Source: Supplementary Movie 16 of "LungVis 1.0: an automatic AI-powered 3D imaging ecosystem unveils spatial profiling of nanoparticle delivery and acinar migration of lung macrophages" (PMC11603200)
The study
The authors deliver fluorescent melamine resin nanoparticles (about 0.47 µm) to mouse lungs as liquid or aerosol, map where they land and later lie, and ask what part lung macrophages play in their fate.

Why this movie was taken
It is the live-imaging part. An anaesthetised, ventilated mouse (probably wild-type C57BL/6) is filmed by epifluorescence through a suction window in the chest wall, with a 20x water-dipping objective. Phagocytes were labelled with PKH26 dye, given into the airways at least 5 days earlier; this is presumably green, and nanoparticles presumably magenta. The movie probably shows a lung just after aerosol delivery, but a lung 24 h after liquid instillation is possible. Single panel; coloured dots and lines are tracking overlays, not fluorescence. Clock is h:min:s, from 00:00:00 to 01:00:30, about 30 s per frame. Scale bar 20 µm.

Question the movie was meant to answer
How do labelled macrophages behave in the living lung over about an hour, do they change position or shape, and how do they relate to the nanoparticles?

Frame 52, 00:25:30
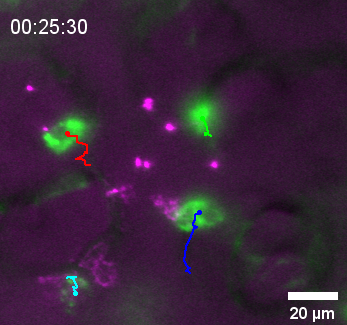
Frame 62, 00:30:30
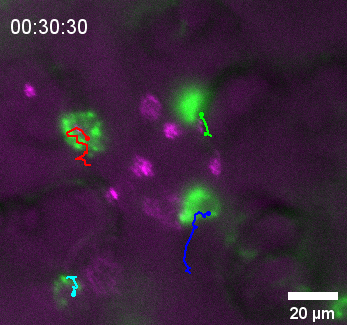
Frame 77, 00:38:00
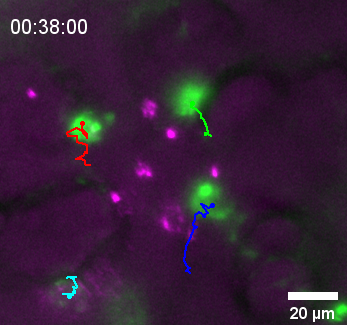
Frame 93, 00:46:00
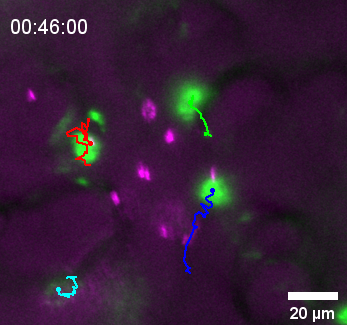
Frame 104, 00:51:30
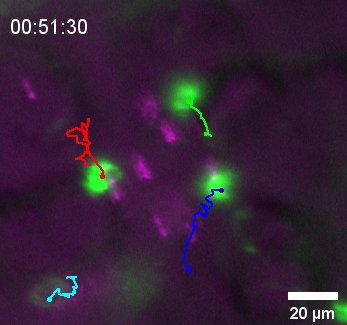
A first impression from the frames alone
Particle rides out on an arm, then is hauled back several times faster than the cell usually crawls. Frames: from about 39:30 the particle leaves the bright body and moves about 6 µm outward. It is cupped under an arched arm at 42:00–43:00 and returns about 11 µm to the body by 44:30, near 5 µm/min. Established: retrograde actin flow and filopodial or lamellar retraction can pull bound cargo toward a cell. Inference: surface capture is a lasting stage here, or a phagosome moved inside a dye-poor sheet. The two have different consequences for how long particles stay exposed to lining fluid.

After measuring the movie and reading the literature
Macrophage carries a particle out and back
In one lung macrophage, a fluorescent particle that the cell had apparently picked up earlier moved out from its bright body and then straight back by 11 µm, at roughly 2 µm per minute on the clock the paper's figure supports, an ordinary speed for cargo held on or in a moving cell.

Two limits come first. This is one particle in one cell of one movie, and whether the particle is inside or outside the cell cannot be tested without a cytosolic label, z-sections or a quencher.

The journey itself is real. The particle moved 6.8 µm outward at frames 79-85, sat under a curved arm, and returned 11.1 µm almost perfectly straight at frames 85-90. Four reference particles shifted under 0.8 µm per five frames. Among about 11 distinct spots, no other exceeded 3.7 µm. The one other cell seen touching a particle made no such excursion.

Two parts of the description weaken. First, speed. The movie clock gives about 4.5 µm/min, but Figure 6a labels the same field at one minute per movie frame, ending at 02:02, and caption and text say 2 h. Overlay track speeds fit the paper's range only with that interval. The likelier speed is 2.2 µm/min; Methods give no interval. Second, contrast with the cell. In five-frame displacements, independent of the clock, the particle exceeds the cell's typical motion 3.5-fold but its peak only 1.4-fold. The body moved 8.1 µm in an overlapping window, and the particle had moved 8.3 µm when first taken up.

What came before matters. A static particle enters the cell's outline from about frame 53, and a particle is seen there until it emerges opposite at about frame 80. I infer one particle, though it dims twice. The simplest account is cargo already held by the cell, moving with a protrusion that extends and withdraws.

Evidence for a thin stained sheet around the particle is absent. Green there matches haze, while the same test sees this cell's real dim flaps. That counts against an internal position in a sheet of similar brightness. But a faint synthetic sheet also escaped the test, and stronger ones were recovered in only three of seven frames, so a dye-poor sheet remains possible. Speed does not decide: 2.2 µm/min matches surface cargo on filopodia, yet a retracting arm would carry an internal phagosome equally.

The paper does not describe the event; Supplementary Figure 14 adds nothing on it. The nearest paper opened reports macrophages crawling to and engulfing inhaled particles in the same preparation. What remains is a single particle's out-and-back movement, of a kind familiar from cultured cells. More useful is the likely twofold clock discrepancy, which affects any rate taken from this movie.

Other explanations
1. Surface-bound particle drawn in by retrograde flow or retraction (about 30%, part of the 75%). For: straight inward path; 2.2 µm/min equals the 2.2 ± 0.8 µm/min of virus on filopodia and lies in the quoted 1-5 µm/min for actin flow; no sheet seen. Against: a particle is in the cell outline for about 25 frames beforehand; the path is not along the visible arch.
2. Phagosome carried in a dye-poor lamella (about 45%, the rest of the 75%). For: earlier entry into the outline and comparable movement with the cell at frames 52-63. Against: no sheet detected, and none as bright as the cell's other flaps. Speed does not identify a motor: processive phagosome runs in macrophages average about 0.25 µm/s over about 0.5 µm.
3. Passive carriage under or over the cell, pushed in lining fluid (about 15%). Widefield imaging cannot exclude it.
4. A different particle enters focus, so pick-up and excursion are unrelated (about 10%). Dimming at frames 59-61 and 75-78 allows it; the return itself is continuous.
5. Drift, breathing or focus artefact for the return (under 3%). Against: still neighbours.

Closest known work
NEAREST: PMC12594175 (opened, passages): lung IVM of PKH-labelled alveolar macrophages crawling toward and engulfing inhaled quantum dots; speed rises from about 0.5 to 1 µm/min. Same preparation and uptake. It uses a pH-sensitive dye to separate engulfment from attachment, the test missing here. What is left as new: one particle's out-and-back movement, not found in the passages read.
PMC2518865 (opened, passages): virus on the outside of filopodia moves inward at 2.2 ± 0.8 µm/min with actin flow. Same speed and direction; different cell and cargo, with surface position shown.
PMC3791455 (opened, passages): macrophage filopodia hold and lamellipodia lift surface-bound E. coli in vitro; it cites filopodia pulling targets inward, but did not itself see that.
PMC11130734 (opened, passages): bead phagosomes in J774A.1 macrophages move both ways, at smaller scale and higher instantaneous speed.
PMC6427835 (abstract only): microglial filopodia and lamellipodia extend, retract and internalise debris.

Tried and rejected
First automatic particle track used wrong start coordinates (only the scale bar kept). The red track dot is hidden by its own line frame by frame, so the weighted green centroid was used for cell motion; the thresholded core jumps when the body fragments, e.g. frame 65. Path lengths from overlay dots are approximate. Distance-matched green around the arm was inconclusive (frame 85: 54 vs 53; frame 87: 56 vs 35 on the convex side but 66 on the left). Haze model: no excess at the particle; its controls show it sees real flaps but not a dim synthetic sheet. The first wider particle count crashed in part and was redone. No repeat found in another cell or later in this one.

